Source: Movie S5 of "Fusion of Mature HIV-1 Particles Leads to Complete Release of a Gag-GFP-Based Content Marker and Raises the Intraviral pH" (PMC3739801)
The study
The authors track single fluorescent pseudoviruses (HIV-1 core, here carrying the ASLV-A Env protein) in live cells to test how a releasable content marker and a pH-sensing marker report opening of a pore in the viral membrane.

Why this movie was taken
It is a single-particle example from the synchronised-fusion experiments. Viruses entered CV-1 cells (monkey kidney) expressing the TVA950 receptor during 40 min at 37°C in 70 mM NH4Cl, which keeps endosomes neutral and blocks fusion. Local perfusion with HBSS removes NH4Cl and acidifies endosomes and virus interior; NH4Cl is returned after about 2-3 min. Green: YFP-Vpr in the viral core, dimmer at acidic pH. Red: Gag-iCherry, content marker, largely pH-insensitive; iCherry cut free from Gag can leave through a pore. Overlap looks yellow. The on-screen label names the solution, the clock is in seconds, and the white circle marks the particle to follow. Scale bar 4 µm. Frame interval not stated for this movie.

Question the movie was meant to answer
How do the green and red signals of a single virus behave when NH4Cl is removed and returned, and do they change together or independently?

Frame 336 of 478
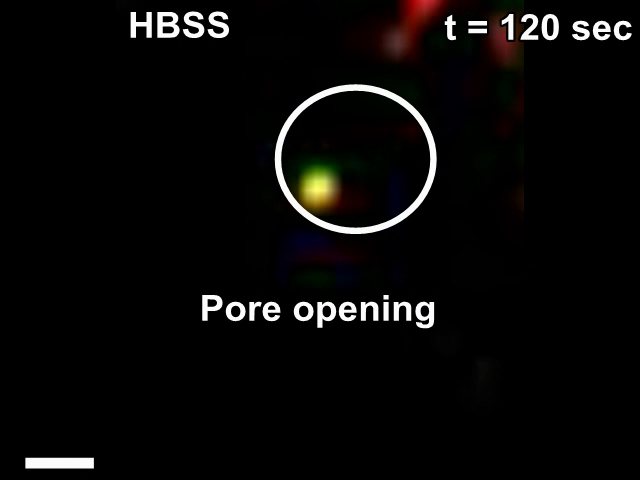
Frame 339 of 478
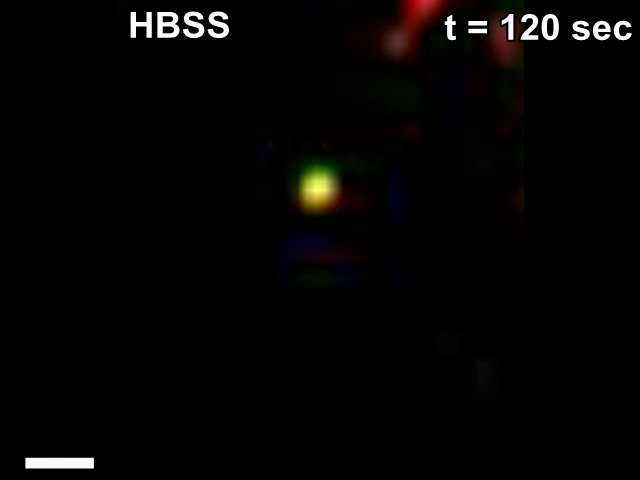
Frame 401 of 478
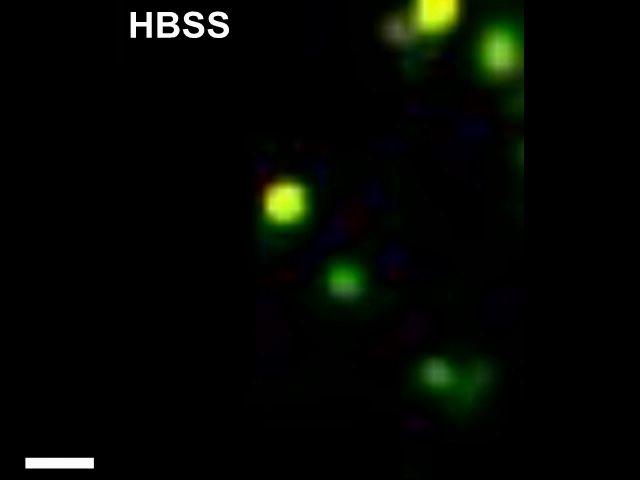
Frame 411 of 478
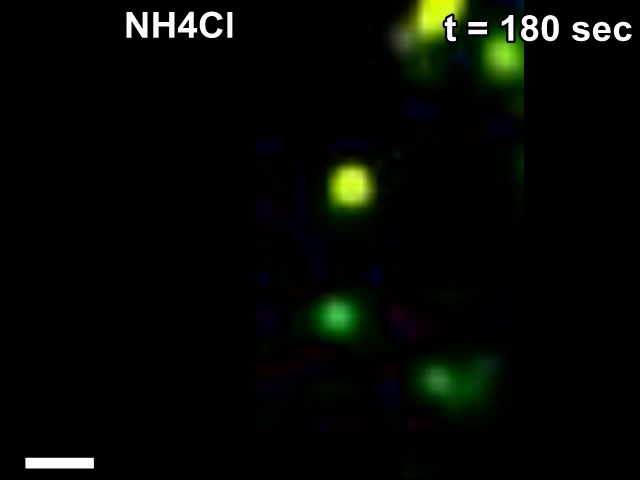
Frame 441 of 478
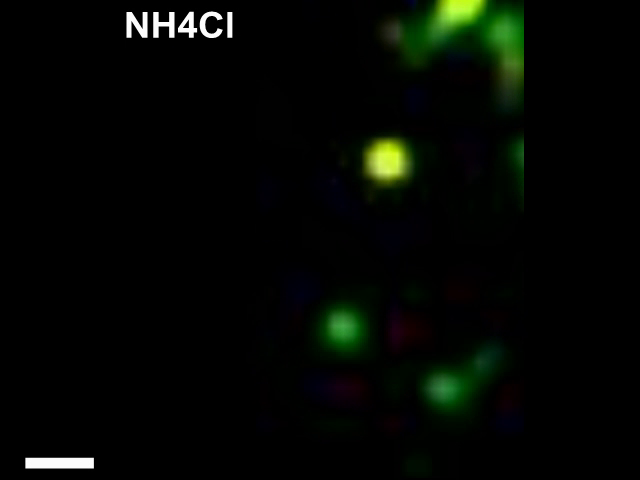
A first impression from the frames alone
An apparently fused virus brightens again in YFP-Vpr when NH4Cl returns. The frames show stable YFP-Vpr up to 394, then a clear rise at 401 that leans the spot toward YFP. A core freely connected to a neutral cytosol should respond little. Inference: the pore may be reporting a cytosolic pH rise; re-neutralisation may have been partial, with V-ATPase pumping against a tiny or flickering pore; or a second, unfused virus may share the spot. Other particles brighten in the same image, so focus could add to it. If the pore explanation holds, the fused core acts as a local cytosolic pH probe.

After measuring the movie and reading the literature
Fused virus brightens twice: already plotted by authors
A single virus labelled as having opened a pore does brighten a second time when ammonium chloride returns, but the source paper plots this for this same virus and explains it by a short-lived pore that closed before the virus interior had fully neutralised.

The virus followed in Movie S5 loses its YFP signal when NH4Cl is removed, regains part of it abruptly at the labelled pore opening, and keeps its red content marker. The first reader noticed a second green rise when NH4Cl returns. In this one virus the rise is real. A clipping-aware fit gives 1.76-fold in green and about 1.25-fold in red; raw sums, clipped, give about 1.4-fold in green. Unfused neighbours brighten in the same images, so the rise is timed to the solution change. Some of the red rise looks like green leaking into the displayed red, and the spot widens slightly, so a little focus change remains possible.

Pore state, pH in this cell and the number of viruses in the spot were not measured, and cannot be from this file. Three causes compete. A small or brief pore may have left the virus partly neutralised until NH4Cl finished the job (about 60%). An open pore may be reporting the cytosolic pH rise (20%). A hidden unfused virus may share the spot (15%). The cytosolic rise in the authors' curve, about 0.1 unit, would raise YFP only 1.03-1.15-fold for assumed pKa values of 6.5-7.1, too little for the step seen, though compressed display values make sizes rough.

Several measurements weaken the closed-pore reading. Seven of 10 clean iCherry-lost spots in Movie S3 also step at NH4Cl return, median 1.16-fold, against 0 of 12 in an HBSS null; the labelled fused virus in S4 rises about 1.2-fold. The step alone therefore does not show that a pore closed. The plateau after opening is level relative to red, but both channels drift down, and the rise expected from an open pore there is only 1.06-1.16-fold. The final signal also exceeds the starting level, which simple re-neutralisation does not explain.

The paper already has the finding. Fig. 8B is the trace of this virus, with the second rise, the cytosolic pH and a drawn open-then-closed pore; Fig. S5 adds two more. The text says the further increase came only after returning to NH4Cl and infers short-lived pores. Fused cores sensing cytosolic pH were reported by the same group in 2012 (PMC3349758).

What is left is a caution: virions that released content show a smaller step too, in Fig. 7A, C and D and in S3 and S4. Raw step sizes in both classes would be needed to take it further. Interest is low.

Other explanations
1) Open pore; YFP reports the cytosolic pH rise at NH4Cl return (the reader's leading idea), about 20%. For: cytosolic pH rises about 0.1 unit then; iCherry-lost spots step by a median of 1.16-1.20 (S3) and 1.2 (S4), near what that predicts. Against: predicted 1.03-1.15-fold against 1.76 seen; clipping and display scaling weaken this comparison.
2) A second, unfused virus in the same spot or endosome, about 15%. For: unfused neighbours brighten in the same image, and it would explain a partial first recovery and retained red. Against: no separation into two is seen after opening, but resolution is limited. Counting viruses per spot could not be done; not excluded.
3) Focus or movement as main cause, below 5%: red rises about 1.25-fold against 1.76 in green; 0 of 12 S3 null spots step.
4) Display, clipping or splice artefact, below 3%: the authors' trace shows the step.
5) V-ATPase pumping against a tiny or flickering pore cannot be told from a closed pore here and is counted within the best explanation.

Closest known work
PMC3739801 (source, opened): same particle, same event, same partial-neutralisation explanation. Left over: iCherry-lost virions also step, plotted in Fig. 7 but not discussed in the passages read.
PMC3349758 (opened by passages): nearest other paper; same NH4Cl arrest/release in TVA800/TVA950 cells. Released Gag-GFP cores in TVA950 cells follow cytosolic pH, so 'fused core as cytosolic pH probe' is known; 3 of 14 recover only at NH4Cl return and are read as cores in a non-cytosolic compartment. Differs in marker and in core separation.
PMC3024281 (opened by passages): small, long-lived and flickering ASLV pores by NC-eGFP release; no NH4Cl-return step in the passages read.
PMC4625717 (abstract only): YFP-Vpr leaves fused cores over minutes.

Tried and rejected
Raw sums were clipped in green, so a clipping-aware fit was used. The first S4 track locked on to the white circle and the first S3 run included the caption region; redone in a check. The S3 figure from a check (12 of 15, median 1.26) was too generous: removing 2 duplicates and 3 neighbour-contaminated spots gave 7 of 10, median 1.16. The claim of a flat plateau was tested and narrowed to level only relative to red. The tracker was lost at about frames 108-118 and disturbed at 338; unused. Focus as main cause rejected by channel ratio and nulls. Four searches gave nothing closer. S1 and S2 were not opened; their legends describe no NH4Cl return.

